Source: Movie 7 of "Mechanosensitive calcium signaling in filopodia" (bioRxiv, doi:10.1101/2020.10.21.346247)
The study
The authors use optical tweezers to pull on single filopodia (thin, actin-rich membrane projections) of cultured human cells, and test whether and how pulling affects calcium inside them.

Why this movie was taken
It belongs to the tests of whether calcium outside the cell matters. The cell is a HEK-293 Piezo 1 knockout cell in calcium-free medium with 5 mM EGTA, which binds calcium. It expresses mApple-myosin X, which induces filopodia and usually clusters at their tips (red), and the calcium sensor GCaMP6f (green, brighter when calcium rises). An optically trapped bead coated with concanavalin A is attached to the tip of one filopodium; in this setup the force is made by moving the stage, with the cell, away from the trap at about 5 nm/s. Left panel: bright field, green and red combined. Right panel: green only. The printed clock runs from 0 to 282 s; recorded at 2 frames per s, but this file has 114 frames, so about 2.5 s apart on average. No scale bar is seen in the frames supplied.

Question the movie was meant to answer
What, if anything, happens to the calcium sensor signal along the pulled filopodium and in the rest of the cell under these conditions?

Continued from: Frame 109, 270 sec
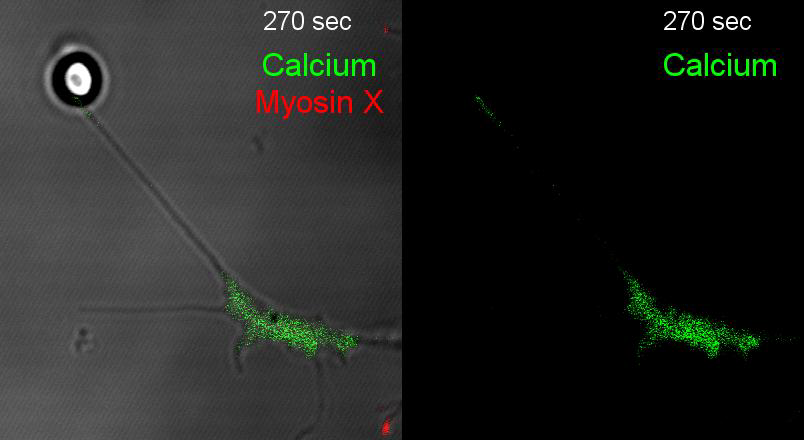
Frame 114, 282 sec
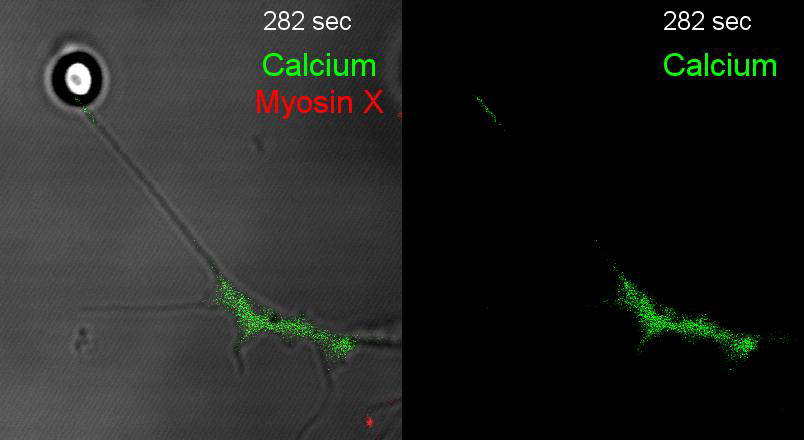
The cell is emptying its swollen middle segment toward both ends, again without a calcium wave. That segment narrows steadily from 272 s to a thin bridge by 282 s, as GCaMP6f gathers in a compact clump at the rear and stays dense around the junction of lobe and neck. Loss in the middle matched by gain beside it fits cytoplasmic flow, probably squeezed by cortical contraction, better than store release. The notch I suggested was a pinch at 270 s fills in, so it was not a lasting constriction.

The pulled filopodium remains straight and attached; its line by the bead stays short, and specks near its root do not travel. Its bead has crept only slightly back since the stage stopped, so most of the tension is still held. Below, a myosin X tip moves inward, showing that filopodial motility continues.

Over about 1.1 µm of stage travel, followed by some 50 s of holding, this cell shows no sustained calcium rise. With both external calcium and Piezo1 removed, this movie alone cannot say which absence matters, and small rises could escape such dim sensor signal.

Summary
A filopodium is a membrane tube usually built around bundled actin; force at its tip can load both membrane and core, and can reach calcium-permeable channels. Here EGTA removes the drive for influx and Piezo1 is absent. The pulled filopodium took up load from about 55 s, drew its bead roughly 0.5 µm by 232 s, and was then held when the stage stopped at about 230 s. It stayed straight and attached to 282 s, with GCaMP6f confined mainly to a short line by the bead and sparse specks near the root.

The cell remodelled its process instead. The front lobe drew back by 65 s and tapered around 87, 125 and 145 s. The process dimmed by about 40% to 55 s and then recovered. The rear brightened from 115 s and emptied sharply between 170 and 182 s. Cytoplasm advanced along the pulled root by 212 s, filled the middle segment by 250 s and left it by 282 s. Cortical contraction probably drove this flow. Unpulled filopodia kept moving, and myosin X came and went at their tips, so motility continued without external calcium.

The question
GCaMP6f showed no sustained rise and no travelling wave in the pulled filopodium, either during the pull or during the hold. Its line by the bead roughly doubled in the first 10-25 s, before the bead was displaced, then flickered without spreading. In the process, signal mostly moved with cytoplasm. Diffuse mApple-myosin X, which does not sense calcium, rose and fell with GCaMP6f up to about 230 s, including the rear brightening at 115-145 s, so that is no longer a good candidate for store release. After 240 s GCaMP6f held up better than mApple, from mApple bleaching or a small calcium rise.

The movie argues against a large response, but the shaft is too dim to exclude small rises, force is not displayed, and most of the cell body lies outside the field. Alone it cannot separate EGTA from lack of Piezo1. In the paper's companion movie of a Piezo1-knockout filopodium without EGTA, its stores treated with thapsigargin, the shaft lights up strongly from the bead side within about 2 min. Lack of Piezo1 therefore does not by itself abolish the response, and external calcium is the likelier missing ingredient.

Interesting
First, the left-pointing filopodium loses visible myosin X: its tip signal falls about eightfold by 50 s and is absent at 232 and 282 s, though its shaft remains. After 65 s its tip roughly keeps step with nearby debris, suggesting adhesion. Motor may leave anchored tips; bleaching or defocus could contribute. Moderate confidence. Test with z-stacks, an adhesion marker and myosin X photobleaching recovery.

Second, cytoplasm shuttles between lobe, neck and rear within tens of seconds, suggesting local contraction. The matching mApple signal makes redistribution (or focus) fairly secure, its cause less so; spill of sensor light into the mApple channel could contribute. Test with an inert volume marker, z-stacks and myosin II inhibition.

Third, the bead holds still at first, then follows the surface debris at up to about half its speed or slightly more, and stops when the debris stops. A drifting image would move both together from the start, so the filopodium is probably dragging the bead from the trap centre. Fairly confident; the force needs the trap stiffness. In HeLa cells, pulling on concanavalin A beads never made actin cores grow and mostly drew membrane tethers [PMC6689027], so here much of the load may sit in membrane rather than actin. Test with an actin marker and calibrated bead tracking.

